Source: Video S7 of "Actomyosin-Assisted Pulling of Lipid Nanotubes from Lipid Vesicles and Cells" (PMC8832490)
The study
The authors attach actin filaments to the outside of giant unilamellar vesicles (GUVs, cell-sized lipid bubbles) or living cells and put them on a surface coated with heavy meromyosin, a truncated myosin motor. With ATP, the motors move actin filaments along the surface. The study asks what this motor force does to the attached membranes. Actin and motor protein are purified from rabbit skeletal muscle.

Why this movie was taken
It follows the position of one GUV over time during the assay; a companion movie does this for a Jurkat cell. No living cell is filmed here. Green is most likely the fluorescently labelled GUV membrane (a green-labelled lipid is used elsewhere in the paper). The magenta circle and red line are probably tracking overlays, the line marking the path of the GUV, but no legend was available. GUVs are linked to actin through biotinylated lipids and streptavidin; the exact lipid mix, filament arrangement and focal plane of this movie are not stated. Single panel after an opening text card. A clock in seconds is printed; the last frame reads 570 s. Scale bar 10 µm.

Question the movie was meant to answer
Does the GUV body change position during the recording, and if so, how far and in what direction?

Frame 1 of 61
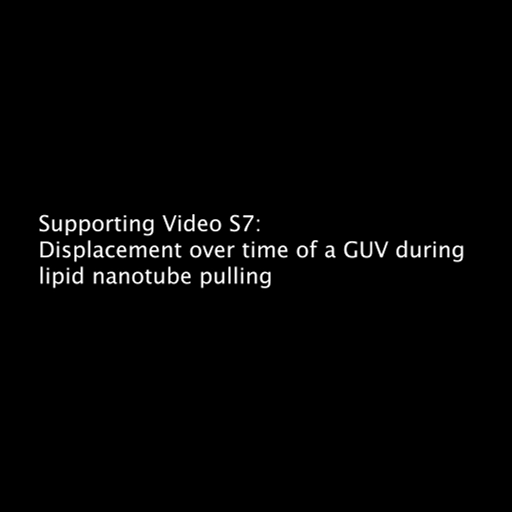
The system is a cell-free hybrid of membrane and muscle proteins. A giant unilamellar vesicle, a single lipid bilayer enclosing water, carries actin filaments on its outer face through biotin-streptavidin links and rests on a bed of heavy meromyosin. Each motor binds actin, hydrolyses ATP and swings its lever arm, so filaments glide over the surface; unloaded filaments in a companion movie of this study glide at about 2 µm/s.

A filament tied to a vesicle has to drag its load. A fluid bilayer resists stretching but bends easily: in one tether-pulling experiment about 20-25 pN started a tube and about 15 pN kept extending it (PMC10744658), while the vesicle body stays behind. Alternatively, the pull could move the whole vesicle. Which happens should depend on membrane tension, on how strongly the body is held to the surface, and on whether filaments pull together or in opposing directions. Tracking the body separates these outcomes, although drift or Brownian jiggling could also displace it.

The vesicle's state cannot be judged yet, because this frame is only a title card. It announces displacement of a GUV "during lipid nanotube pulling", which is the authors' description; no membrane, tube or movement is visible so far.

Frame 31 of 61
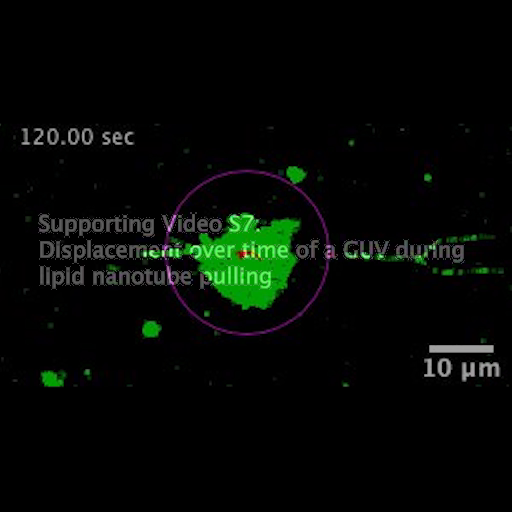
The motors are drawing the vesicle membrane into thin tubes on opposite sides of a body about 15 µm across. One tube is already long when the image first fades in at 90 s, reaching roughly 30 µm from the body and splitting into two branches, so its formation was not seen. The other grows in view, from about 3 µm at 90 s to 9 µm at 120 s, near 0.2 µm/s, although the fading title partly veils it. These are probably nanotubes led by gliding filaments, with the fork arising where motors pull one tube along two paths. The strands look beaded and the longer one is not continuous with the body, perhaps because thin or out-of-focus membrane falls below the display threshold.

The body barely moves meanwhile: its tracking marker shifts about 0.5 µm toward the growing tube. The line drawn on the body, if it is the path, spans 3-4 µm but has the same shape at 90 and 120 s, so it probably shows the whole recording and says little about the motion so far. Opposing pulls may partly cancel, and adhesion may also hold the body. Its angular outline fits pulling or anchoring at several points, though thresholding could roughen the edge.

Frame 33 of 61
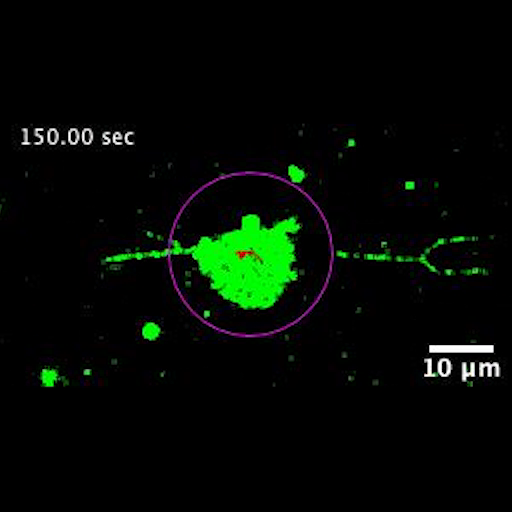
The motors keep feeding membrane into the tube on the unforked side while the vesicle body stays nearly in place. Over these 30 s that tube goes from about 9 µm to 14-15 µm, again near 0.2 µm/s, so its filaments are not yet slowing; a faint side strand appears near its base. The forked tube keeps its junction, but its two branches behave differently: one keeps its reach, while the other draws back by about 2 µm, perhaps because its leading filament slipped or membrane was pulled back along it.

The body is also reshaped: a blunt knob and a side arm stand out more sharply, probably membrane pulled at further actin attachments. The tracking circle shifts only about 0.6 µm toward the fork, cancelling its previous step the other way. A to-and-fro of this size is what changes in outline alone could give a measured centre. The larger neighbouring vesicles hardly move, though one small particle appears displaced by about 3 µm.

The path line did not change with this shift, as expected if it shows the whole recording's path.

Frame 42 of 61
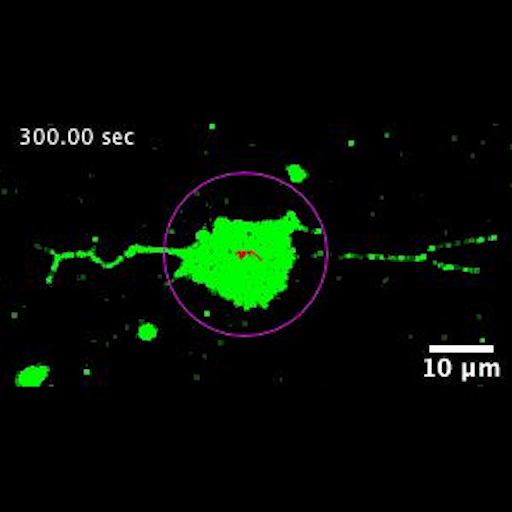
The motors draw the formerly unforked tube out further and then remodel it, while the vesicle body barely follows. Its tip advances about 7 µm by 210 s, slowing from 0.14 to 0.12 µm/s, well below free gliding, then almost stops, probably as membrane tension and drag balance the pull.

This tube is now branched too: its side strand strengthens and the junction moves outward from near the base, leaving one kinked trunk with a small distal fork by 270 s. Joined branches shorten total tube length, so tension could zip them together, with kinks perhaps marking filament attachments.

The body's side arm sends out a curved tube about 8 µm long by 270 s that is gone by 300 s, when a short strand points another way. It may have recoiled after losing its grip, or swung round. The body's knob flattens and the base of the branching tube draws into a cone.

The tracked centre moves about 1 µm toward this tube by 210 s, then slightly back. Mainly the body changes shape: its flank facing this tube bulges out by about 2 µm, while the opposite flank stays within about 0.5 µm. A neighbouring vesicle holds within about 0.3 µm, which argues against stage drift. The original forked tube holds its junction, although one branch shortens by another 1-2 µm.

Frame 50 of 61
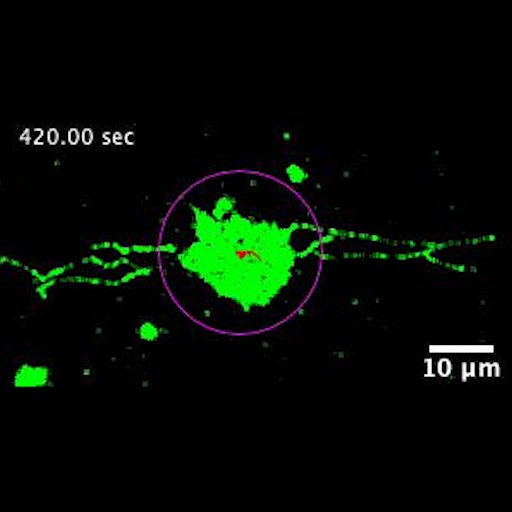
The motors keep pulling new tubes from fresh points on the vesicle while the body stays within about 1.4 µm of its place. The side arm's short strand becomes a tube about 20 µm long, its tip advancing at about 0.12-0.17 µm/s until it meets the original fork. That favours the arm's membrane being gripped again or swung round over permanent recoil.

On the opposite side, a second tube leaves the body's lower corner by 330 s and joins the older trunk by 390 s. A side branch also rises from a trunk kink at right angles, growing to about 7 µm by 390 s, and is gone at 420 s, as if a filament pulled sideways and let go. The trunk's tip passes out of view by 360 s, and by 420 s the single trunk has given way to three strands, so the earlier merging was not final. Filaments gripping at several points probably split and rejoin the fluid tubes; gaps near the body could be breaks or membrane too dim to display.

The body grows a spike and a bud, probably joined by a thin neck. Its tracked centre steps 1.4 µm toward the trunk at 330 s, then partly returns, ending under 1 µm away. Its flank facing the fork does not follow, so reshaping could account for the shift; pulls from both sides, plus adhesion, probably hold it.

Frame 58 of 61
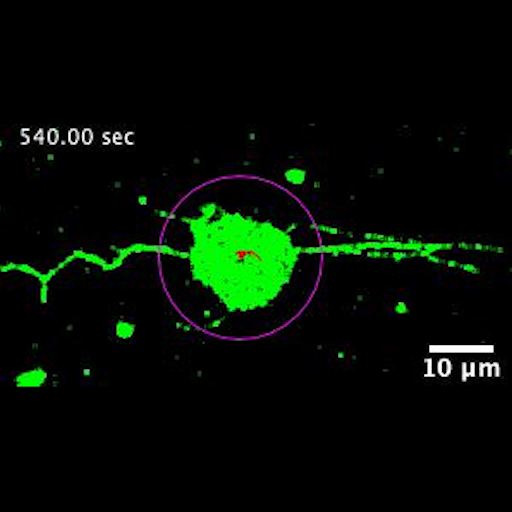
Tension in the tubes now probably zips the network together, while the body still does not travel toward either side. On the side of the later-branching tube, three strands join into a loop-bearing trunk by 450-480 s and a single one by 540 s. Opposite, separate strands come to run as one thicker line for much of their length, beside dotted ones that stay separate. Fluid tubes under tension save membrane by merging; in the endoplasmic reticulum's tubule network, tension likewise slides junctions and removes loops (PMC11494354). The kinks and both distal forks persist, probably where filaments still grip.

Meanwhile the body rounds up: its cone shortens by about 2 µm and its spike recedes, probably as the pulls shift or slacken locally. The motors still find new footholds, with thin strands leaving its upper and lower edges.

The tracked centre shifts about 0.8 µm across the tube axis, mostly between 450 and 480 s, with almost none along it. Loss of the spike could explain that. The round vesicle below the body, almost still until 420 s, moves nearly 4 µm toward the trunk side, while the vesicle above stays within about 0.5 µm. It may be carried by motors or only loosely attached.

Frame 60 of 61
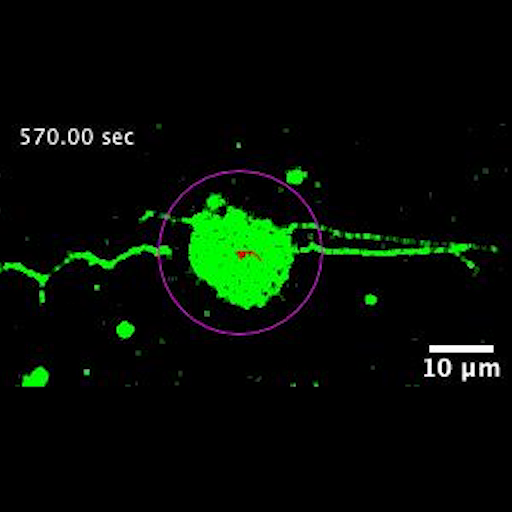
The network keeps rearranging to the end, while the vesicle body stays close to its place. On the original fork's side, the junction slides outward by about 5 µm in 30 s after holding still for minutes. A dotted strand zips into the now straight main tube at the same time, while the ends of both branches stay put to within about 1 µm. Tension probably merged the branches once something holding the junction gave way; the filaments at the ends seem to keep their grip. The separate strand from the body's arm now reads as nearly continuous.

Opposite, the trunk loses its visible link, leaving a gap of about 3 µm. Its kinks hold and the body does not spring away. Smaller gaps here at 420 and 510 s closed again, so a dim connecting tube may remain, or filaments pin the trunk after a break. Above it, a thin strand appears 2-3 µm longer; the strand from the lower edge is gone.

The tracked centre moves another 0.8 µm across the tube axis, but mainly the bud side of the body expands, so reshaping explains it. The round vesicle below has stopped; a different small one, first seen at 540 s, is now 5 µm away. About 2 µm of the 3-4 µm path lies where the marker never goes from 90 s on, so it probably came earlier, toward the trunk side, against tubes of some 30 µm: membrane yields far more readily than the body moves.

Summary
Heavy meromyosin on the surface pulls actin filaments that are tied to a vesicle's outer membrane, and each pull is shared between drawing out membrane and moving the body. Here membrane yields more readily. When the image appears at 90 s, a forked tube, probably a nanotube, already reaches about 30 µm from a body about 15 µm across; its formation was not seen. The opposite tube grows in view, from about 3 µm at 90 s to 15 µm at 150 s, slows from 0.2 to 0.12 µm/s by 210 s, then branches and kinks by 270-300 s. It leaves the field by 360 s and is three strands by 420 s.

Between 300 and 420 s the body's side arm sends another tube to the original fork. From 450 s strands merge, probably because tension shortens a fluid network, while the body rounds up. By 570 s the original fork's junction has shifted outward by about 5 µm, and the kinked trunk has lost its visible link to the body without recoiling. Actin is not visible, so filament positions are inferred.

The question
The body changes position only slightly. From 150 to 570 s the tracked centre shifts about 1.6 µm toward the kinked trunk, roughly a tenth of the body's diameter, with back-and-forth steps of up to 1.4 µm on the way. Much of this is probably reshaping: the flank facing the fork stays within about 0.6 µm from 150 s on, while the flank facing the trunk bulges out about 2 µm by 300 s and partly returns. Sideways steps are about 1 µm or less and reverse between 540 and 570 s. A neighbouring vesicle above the body stays within about 0.5 µm, which argues against large drift.

The unchanging line is probably the whole path: the marker's positions from 90 to 570 s all fall on one part of it. It spans about 4 µm, and its remaining tail, about 2 µm, was probably covered before 90 s in the same general direction.

The movie answers this partly: small displacement is clear at 150, 300, 540 and 570 s (frames 33, 42, 58, 60), but the motion before 90 s is known only from the line, and travel cannot be fully separated from shape change.

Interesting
1. One trunk kink lies at almost the same place at 300-360, 540 and 570 s, and the trunk's distal fork stays within about 1-2 µm from 360 s, although strands split and rejoined meanwhile. They may mark filaments held by motors or other adhesion sites. Confidence is moderate. Imaging labelled actin alongside membrane, then severing the tube with a laser, would test whether the kink holds.

2. The original fork zips outward late, its junction moving about 5 µm between 540 and 570 s, after staying put for minutes, while the ends of both branches stay in place. A hold at the junction, rather than at the branch ends, may have let go, so tension could merge the branches. Confidence is moderate for merging and low for release. Faster two-colour imaging, or changing membrane tension osmotically, would test it.

3. Small vesicles can move farther than the large body: a round one below the body is almost still until 420 s, then shifts about 4 µm toward the trunk side by 540 s and stops; another, if it is the same particle in both images, travels 5 µm in the last 30 s. Small vesicles may carry unopposed filaments or adhere less. Confidence is low, since diffusion is possible. Tracking many sizes with and without ATP or actin would separate these.

